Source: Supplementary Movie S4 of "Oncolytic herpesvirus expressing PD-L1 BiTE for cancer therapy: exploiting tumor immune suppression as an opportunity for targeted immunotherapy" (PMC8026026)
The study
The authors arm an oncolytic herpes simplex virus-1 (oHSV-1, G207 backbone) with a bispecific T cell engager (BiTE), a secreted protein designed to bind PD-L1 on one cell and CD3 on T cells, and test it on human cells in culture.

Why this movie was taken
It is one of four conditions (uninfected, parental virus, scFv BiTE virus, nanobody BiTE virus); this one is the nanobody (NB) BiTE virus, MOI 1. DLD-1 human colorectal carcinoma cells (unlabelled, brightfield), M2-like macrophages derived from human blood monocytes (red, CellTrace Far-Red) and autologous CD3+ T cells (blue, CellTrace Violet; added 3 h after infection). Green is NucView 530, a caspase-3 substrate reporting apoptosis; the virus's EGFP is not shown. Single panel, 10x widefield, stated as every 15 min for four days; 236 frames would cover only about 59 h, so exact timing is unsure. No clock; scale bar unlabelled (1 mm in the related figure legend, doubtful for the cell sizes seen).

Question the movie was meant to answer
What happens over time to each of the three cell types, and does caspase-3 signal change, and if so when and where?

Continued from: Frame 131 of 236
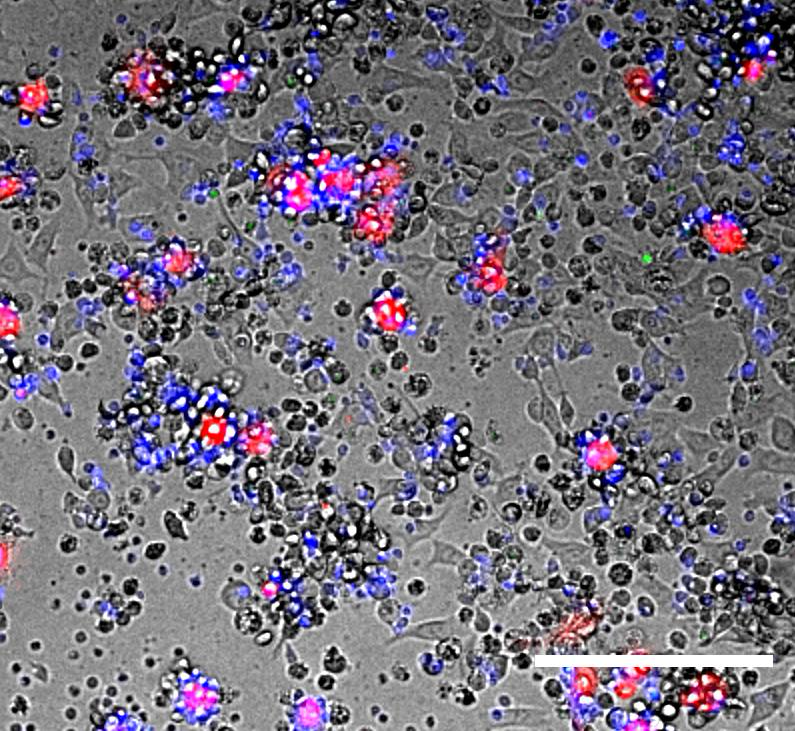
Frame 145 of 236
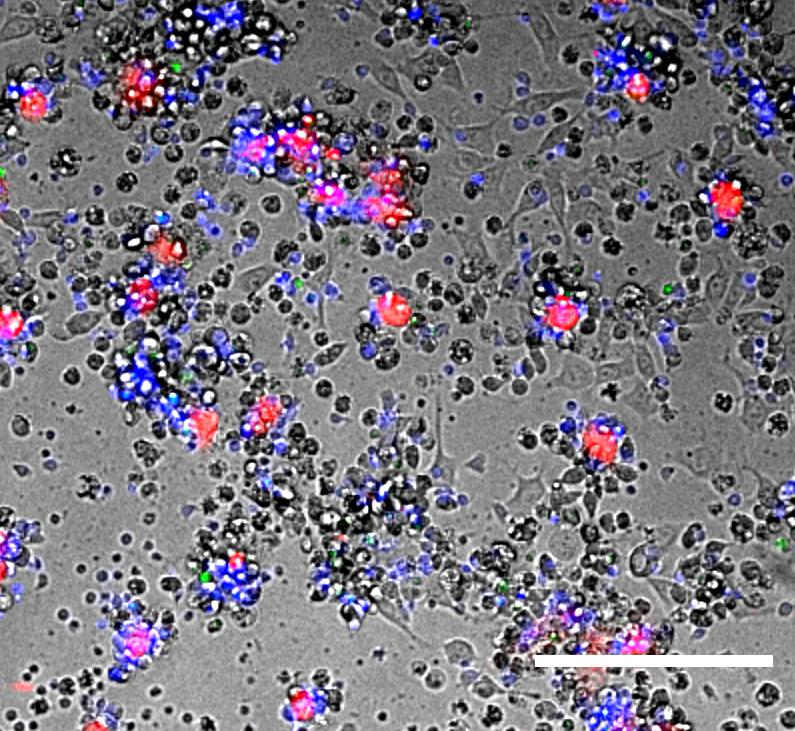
T cells are now linking separate macrophages into chains, but the links keep being remade. A T cell-covered macrophage from above joins the central aggregate about midway; the aggregate then loosens into two lobes, still connected by T cells. The T cell mass beside the lower-left pair shifts upward and forms an arc reaching the left pair. BiTE bridging could sustain this, with T cell adhesion and macrophage crawling adding to it.

Engagement remains reversible: the macrophage below the central aggregate loses most of its T cells, regains some, then ends partly bare yet strongly labelled. The one right of centre crawls down and then away toward the right, rounding beneath T cells and refractile cells.

More DLD-1 cells are rounded and grainy, with bare ground around them and fewer flat survivors. The parental-virus sheet is still largely flat at this stage, so T cell killing probably adds to viral lysis. NucView specks are slightly more frequent, including one at the edge of the lower-left T cell cluster. Some overlap T cell label, so T cells may be dying or touching dying cells or debris. Caspase-3 activation remains sparse.

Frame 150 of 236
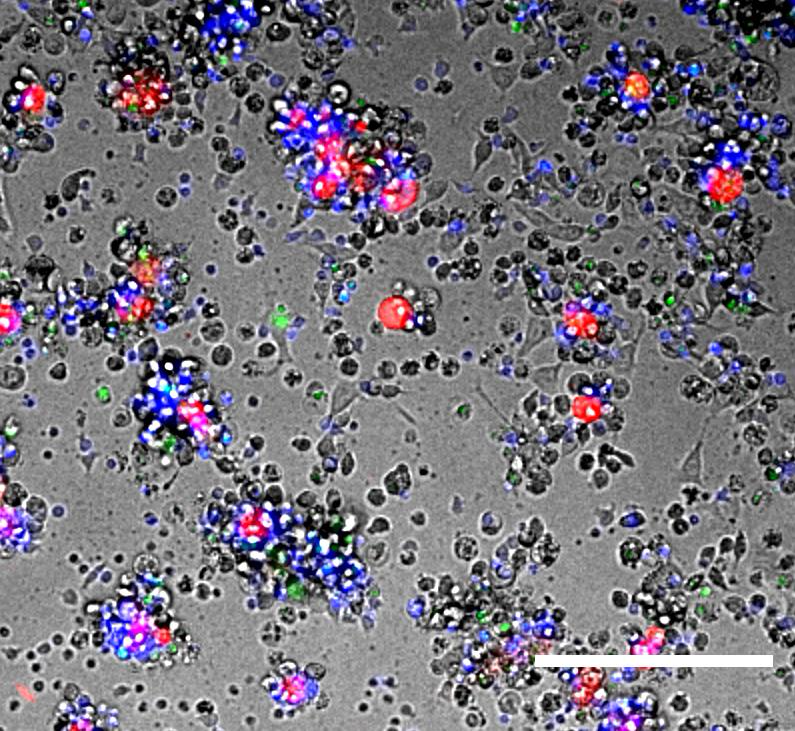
Caspase-3 activation is becoming more frequent and, for the first time, coincides with a macrophage. NucView-positive area rises nearly fourfold. From about midway, signal overlaps the upper cell of the left macrophage pair and persists, so this cell may be entering apoptosis under T cell attack; an apoptotic T cell or debris on or inside it would look the same. It also overlaps the upper-right macrophage in the last two frames, too briefly to assign. Larger NucView bodies appear on the open ground nearby, and specks dot several clusters, though most macrophages remain negative.

T cells meanwhile consolidate. The loose pile below centre, which I described mainly as detached tumour cells, tightens at once into a dense mass rich in T cells, and a macrophage joins it midway. The central lobes repack into one aggregate, and the right-edge macrophage gains a T cell clump. By contrast, the macrophage below the aggregate stays nearly bare, smooth and strongly labelled, so rounding does not require continuous T cell cover.

DLD-1 cells are now mostly rounded or spindly, with few flat survivors, a far greater loss than under parental virus at this stage, so infection alone probably does not account for it.

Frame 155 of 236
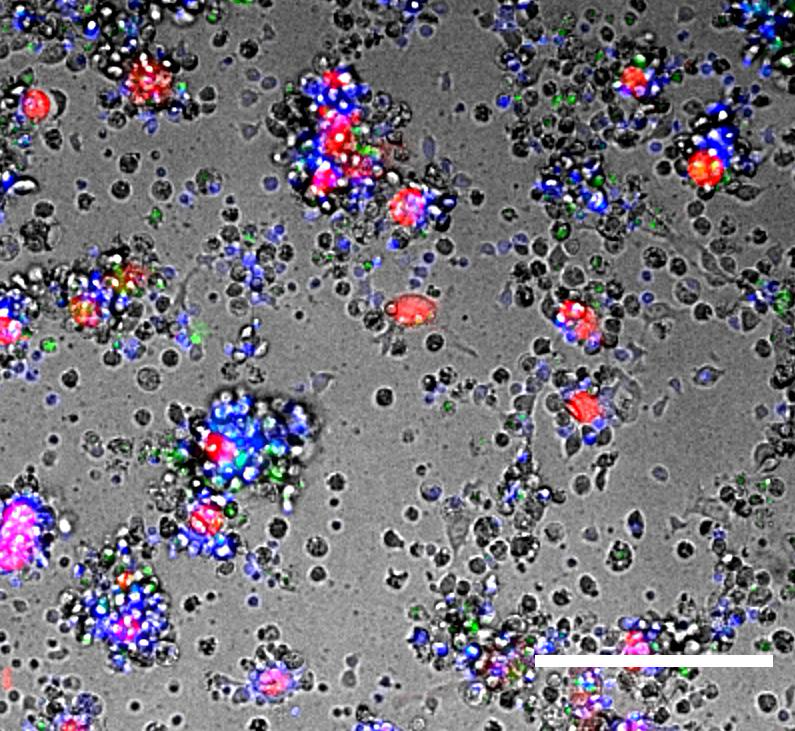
T cell-rich aggregates are pulling together, then splitting. The macrophage cluster below the left pair moves down to meet the T cell mass from the pile; they join midway, briefly link with the lower-left cluster, then that link breaks as the upper part tightens into a dome. BiTE bridging, T cell adhesion and macrophage traction probably all contribute. At the left edge, two macrophages merge in outline under T cells and stay together.

NucView now overlaps both cells of the left pair, the lower one from about midway onward. This strengthens the case for macrophage apoptosis under T cell attack, though overlying dying T cells could still be the source. The macrophage near the right edge shows weaker overlap that begins early and lasts through the interval.

By contrast, the nearly bare macrophage below the central aggregate flattens and spreads at once, then becomes oval, so its earlier rounding was reversible and it is probably alive. That fits relief from T cell contact, without proving it.

Fewer flat or spindly DLD-1 cells remain on the right, where rounded cells now predominate. Because the parental-virus sheet is still largely attached, this loss probably reflects T cell attack as well as infection.

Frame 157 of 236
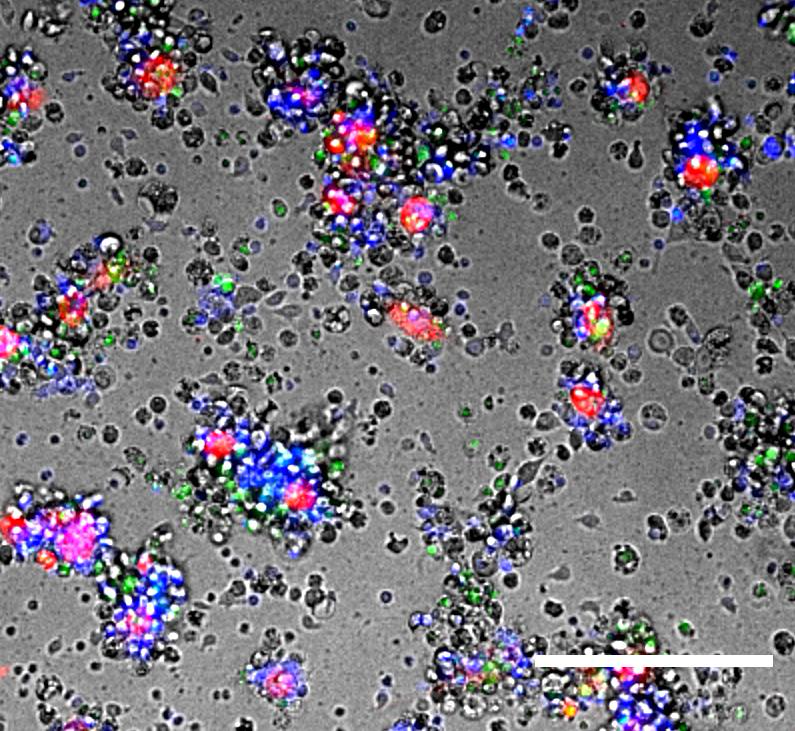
T cell-bound macrophages are merging on a larger scale. In the mass left of centre, the lower macrophage is drawn into the T cell dome, which opens into a broad bridge with a macrophage at each end. The left-edge macrophages spread inward and link up with the lower-left cluster by the end. A T cell-covered macrophage from above joins the central aggregate, and the loose T cell clump to its right probably does too. BiTE bridging and T cell adhesion could hold these together, while macrophage traction and drift of loose cells would explain the speed.

The nearly bare macrophage stays elongated but regains refractile cells and a T cell or two, so its release was brief.

NucView now overlaps the upper macrophage right of centre, possibly early apoptosis or an overlying dying cell. It persists on the left pair and, slightly weaker than before, on the right-edge macrophage. Most macrophages remain strongly labelled without clear caspase-3 signal.

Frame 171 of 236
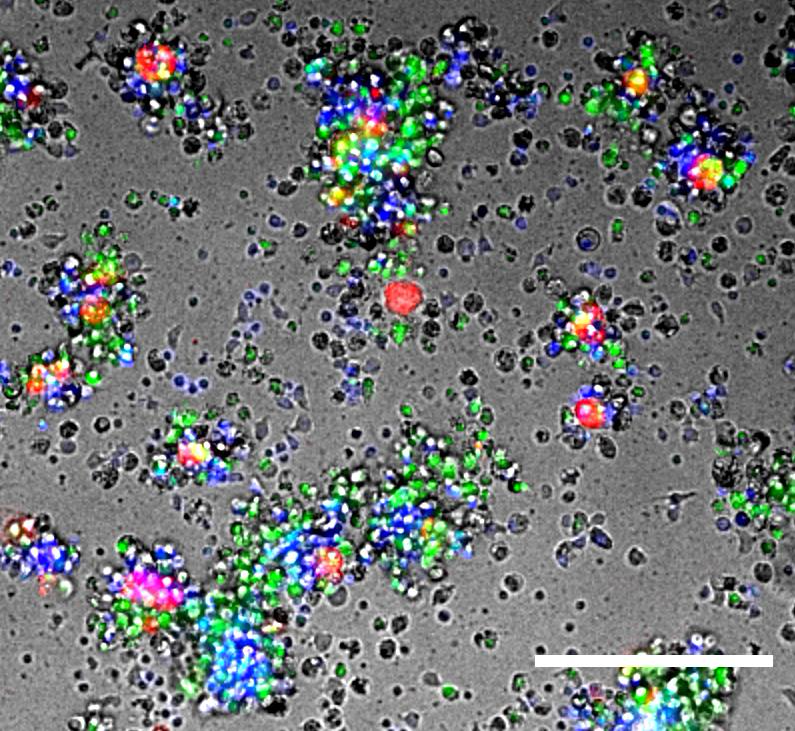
The caspase-3 wave has now arrived, concentrated in the T cell-rich aggregates. NucView-positive area increases gradually, then sharply late, to about four times its starting value. About three quarters of it lies in aggregates covering roughly a fifth of the field; isolated cells on open ground light up less often. Many positive cells are unlabelled, probably dying DLD-1 cells; others overlap T cell label, so T cells may also be dying or gripping apoptotic targets. Parental virus activates far less caspase-3 at this stage, under a tenth of this area, so BiTE-directed granzyme killing is the likeliest driver, with viral apoptosis and crowding of dying cells as contributors. In other work, engager-driven killing of M2-like macrophages by T cells needed perforin (PMC6873687).

Macrophages are drawn in too: NucView now overlaps most of them, including both upper-right ones, and the central aggregate's macrophage label breaks into smaller patches, suggesting death or burial under other cells. The formerly bare macrophage stays elongated while T cells flank it midway, then rounds up late. NucView flickers over it for one frame, probably from a neighbour, before it ends smooth, strongly labelled and negative, so T cell contact alone has not killed it.

The dome splits early, but its lower part later joins the lower-left cluster and a newly condensed clump in one chain.

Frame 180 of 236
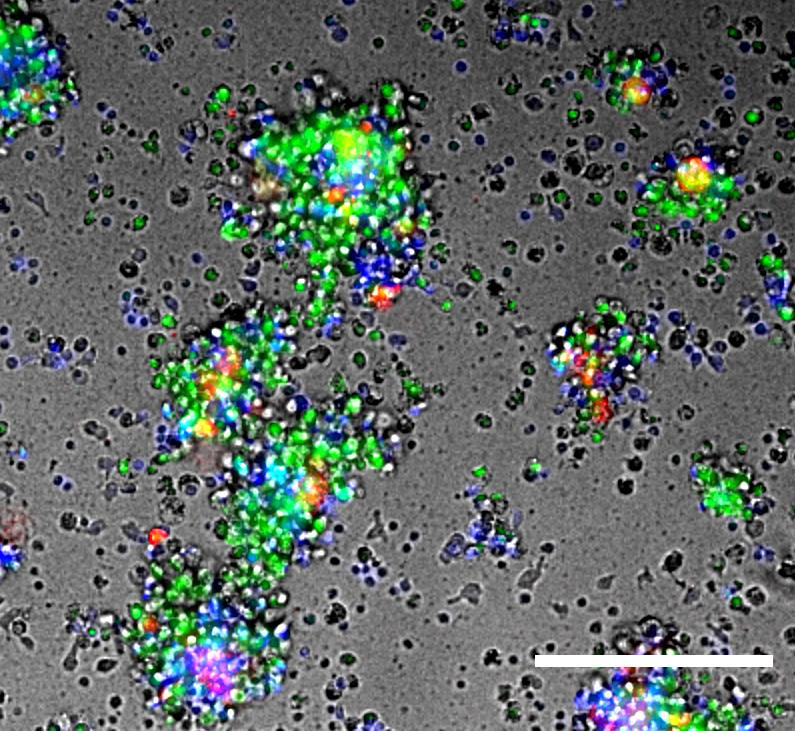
Aggregates keep consolidating as caspase-3 activation intensifies within them, and macrophages now show stronger signs of death. The upper-left macrophage joins the central aggregate early, and the mass then compacts with NucView-positive cells across most of it. The left pair merges with its lower neighbours late, forming a broken column of clusters with the masses below. BiTE bridging could hold these cells together, but dying cells may also stick nonspecifically.

The formerly bare macrophage abruptly loses its smooth outline early: its labelled area shrinks by about a third in one step and to roughly half by the end, beside a faint haze that soon fades. NucView overlaps the remaining body as soon as it collapses and largely stays, with T cells at its border. Apoptosis with membrane failure would fit, though a neighbour's signal could lie over it; its release from T cells brought only a reprieve. The lower macrophage right of centre stays bright until late, then turns patchy as it is drawn into its neighbour's cluster. NucView overlap strengthens on both upper-right macrophages, yet they remain round and compact, consistent with apoptosis before breakup, though overlying dying cells could contribute.

Only scattered spindly or flattened unlabelled cells remain, so little of the tumour sheet survives.

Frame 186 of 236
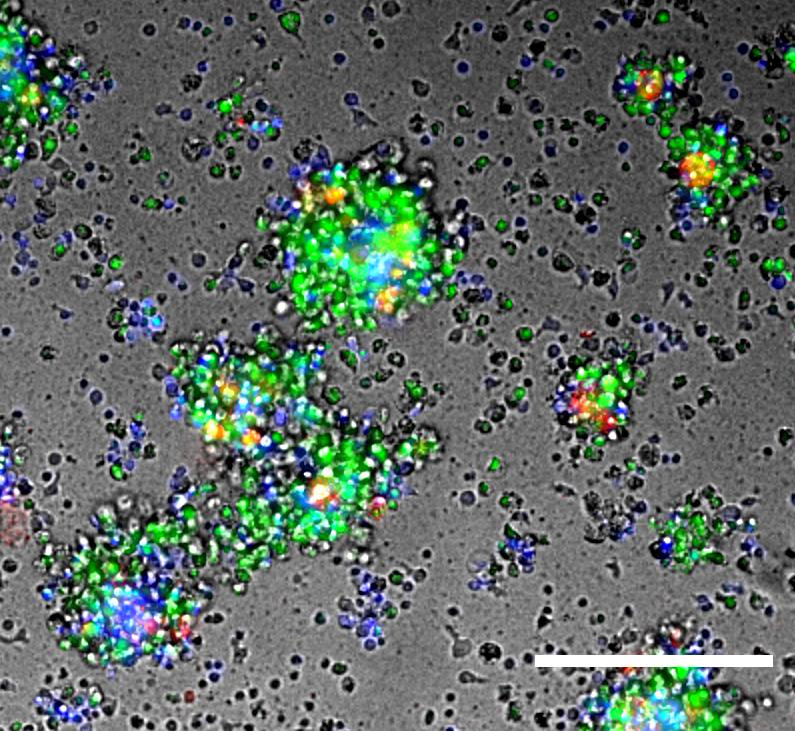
The central aggregate is contracting from a loose, tailed mass into a tight ball. A macrophage-labelled body, probably the one that had just collapsed, swings with its T cell clump away from the aggregate's lower edge early, returns one frame later and is then drawn in. It turns irregular and elongated just before the mass rounds up, abruptly, in the last step, and NucView then overlaps it almost completely, fitting apoptosis or burial among apoptotic cells. Such cohesive rounding could come from BiTE-bridged or activated T cells pulling inward, or from adhesion among dying cells, and it takes up the tail that had reached toward the clusters below.

The isolated macrophage above the lower-left cluster disappears from open ground early, as a labelled body appears in the junction below the left pair. It probably joined there; NucView overlaps that body by the end, suggesting apoptosis or overlying dying cells. The pair right of centre also packs into one patchy, more NucView-positive cluster. The two upper-right macrophages hardly move closer, but their NucView-rich shells touch by the end.

Many single T cells still look round and NucView-negative, so apoptosis remains concentrated in the aggregates.

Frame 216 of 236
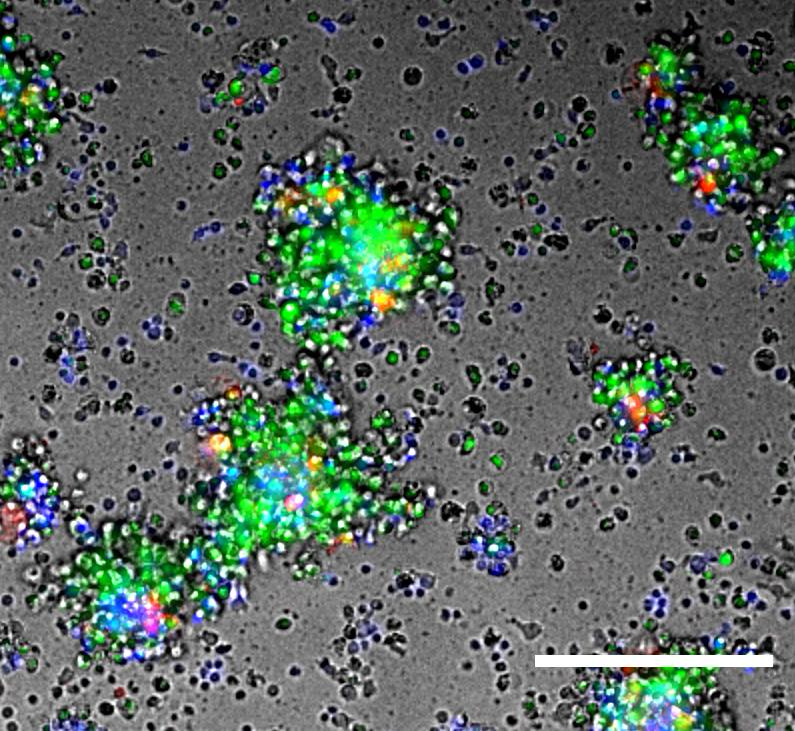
Aggregates are coalescing around dying cells more than new killing is visibly spreading. The left pair's mass packs into the junction mass below until the gap closes about midway, leaving one broad cluster. The central ball sends a tail of T cells and grainy cells down to this cluster within the first half, and the connection then thins toward a stalk, so its rounding was temporary. At the left edge, a T cell cluster meets the lower-left mass, then parts from it. T cell traction through BiTE bridges could drive this, as could sticky debris.

The two upper-right clusters fuse late as their round macrophages shrink to labelled patches less than half their starting area. The round macrophage in the junction also turns patchy midway, which fits apoptotic breakup or burial under other cells. A labelled body at the central ball's lower edge protrudes, then draws back in. NucView overlaps it almost throughout, a little less while it protrudes, so it may be a dying macrophage moved by its neighbours or a living one partly hidden by them.

NucView stays dense in aggregates without clearly rising, suggesting caspase-3 activation there has plateaued. Single T cells remain mostly negative, and a few look elongated, suggesting some survive and move.

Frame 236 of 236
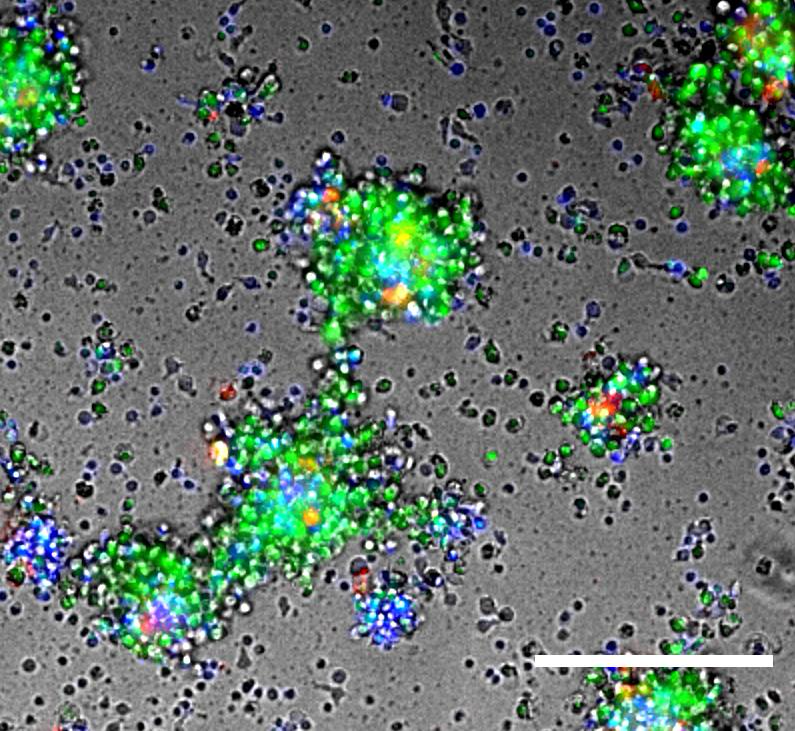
T cells outlast their targets and are still organising as the movie ends. On open ground below the junction mass, scattered T cells condense about midway into a tight, mostly NucView-negative clump, which has a small macrophage-labelled body at its edge by the end. The left-edge T cell cluster also tightens and meets the lower-left mass again, while another small clump joins the junction mass. Such clumping fits activated T cells adhering to one another, with BiTE bridging perhaps needed less now.

The stalk below the central ball thins but holds. A large NucView-rich cluster arrives midway beside the upper-right one and they join. That arrival accounts for much of the rise in NucView here; elsewhere it grows only slightly, supporting a plateau, probably because few targets remain: no tumour sheet survives, and most macrophages are compact or patchy remnants. A few bright ones, mostly within aggregates, could still live.

The other movies end differently unless a BiTE is present. Uninfected cultures keep their sheet and stay NucView-negative, which argues against donor reactivity alone. Parental virus leaves much of the sheet and about a twelfth of the NucView area. The scFv BiTE virus ends, like this one, in NucView-rich aggregates on bare ground. BiTE-directed killing therefore probably accounts for most of the difference, with one field per condition as the limit.

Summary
The virus is designed to make DLD-1 cells secrete a BiTE that bridges T cell CD3 to PD-L1, probably on macrophages as well as tumour cells, while lysing them. Times assume 15 min per frame; if the movie spans four days, they stretch about 1.6-fold. At first, T cells lie separate among spreading tumour cells and crawling macrophages. By frame 26 (about 6 h) they form compact clumps at the sheet edge and around macrophages. DLD-1 cells visibly round and separate by frame 48 (12 h), then detach, and the sheet is largely gone by frame 157 (39 h). Meanwhile T cells coat macrophages, which stay motile, round up reversibly and join shared aggregates (frames 65–157, 16–39 h); T cell label overlaps about half of the macrophage area, against about a tenth under parental virus. NucView becomes more frequent around frame 150 (37 h), surges within aggregates by frame 171 (42 h) and plateaus from about frame 186 (46 h), apart from clusters that move into view. At the end (59 h), dense apoptotic aggregates contain macrophage remnants, beside T cell clumps that are mostly NucView-negative.

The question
Largely answered. Caspase-3 signal clearly increases, late and mainly in T cell-rich aggregates: sparse at frame 129, more frequent at 150–157, abundant from 171 to 236. DLD-1 cells round and detach first (48–157), mostly without NucView. Macrophages survive long T cell contact; NucView overlaps one or two of about 20 at 150 and most by 171, and strongly labelled macrophage area falls to about a tenth of its start, against roughly half in the uninfected and parental movies. T cells cluster, and nearly all single ones remain NucView-negative, so many probably survive. The controls point to the BiTE: without virus the sheet persists and NucView stays absent; with parental virus much of the sheet persists and NucView ends at about a twelfth of this area; the scFv BiTE virus gives the same aggregates and NucView surge. Infection alone, or donor reactivity alone, is therefore an unlikely cause. Limits: one field per condition, viral spread not shown, and widefield overlap cannot reliably assign signal inside aggregates to one cell type.

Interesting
1. DLD-1 rounding precedes the NucView surge by over a day, yet it outpaces rounding under parental virus, so it seems to need the BiTE. T cells may injure infected cells while viral proteins hold back caspase-3; HSV-1 is known to delay apoptosis (PMC3185536). The lag is clear, its cause unsure. Test: image EGFP, NucView and a membrane-permeability dye together, with and without a caspase inhibitor or a perforin inhibitor.

2. Macrophages also round up late under parental virus, with few T cells on them and little NucView, so shape change and killing are separable. Here one macrophage flattened again after rounding, then collapsed at frame 173, and NucView overlapped its remnant at once. Infection or stress may round macrophages, and T cells then kill them. Confidence is moderate for the rounding, low for the single collapse. Test: follow viral protein, NucView and dye entry in single macrophages by confocal imaging, with T cells present or omitted.

3. T cell-coated macrophages seem to seed aggregates that merge, and apoptosis concentrates there; this happens in both BiTE movies but not in the parental one. They may focus killing, or merely collect dying cells. The pattern is clear, causation unsure. Test: deplete macrophages, or block PD-L1 or the adhesion molecule LFA-1, and compare aggregation and NucView by confocal imaging.

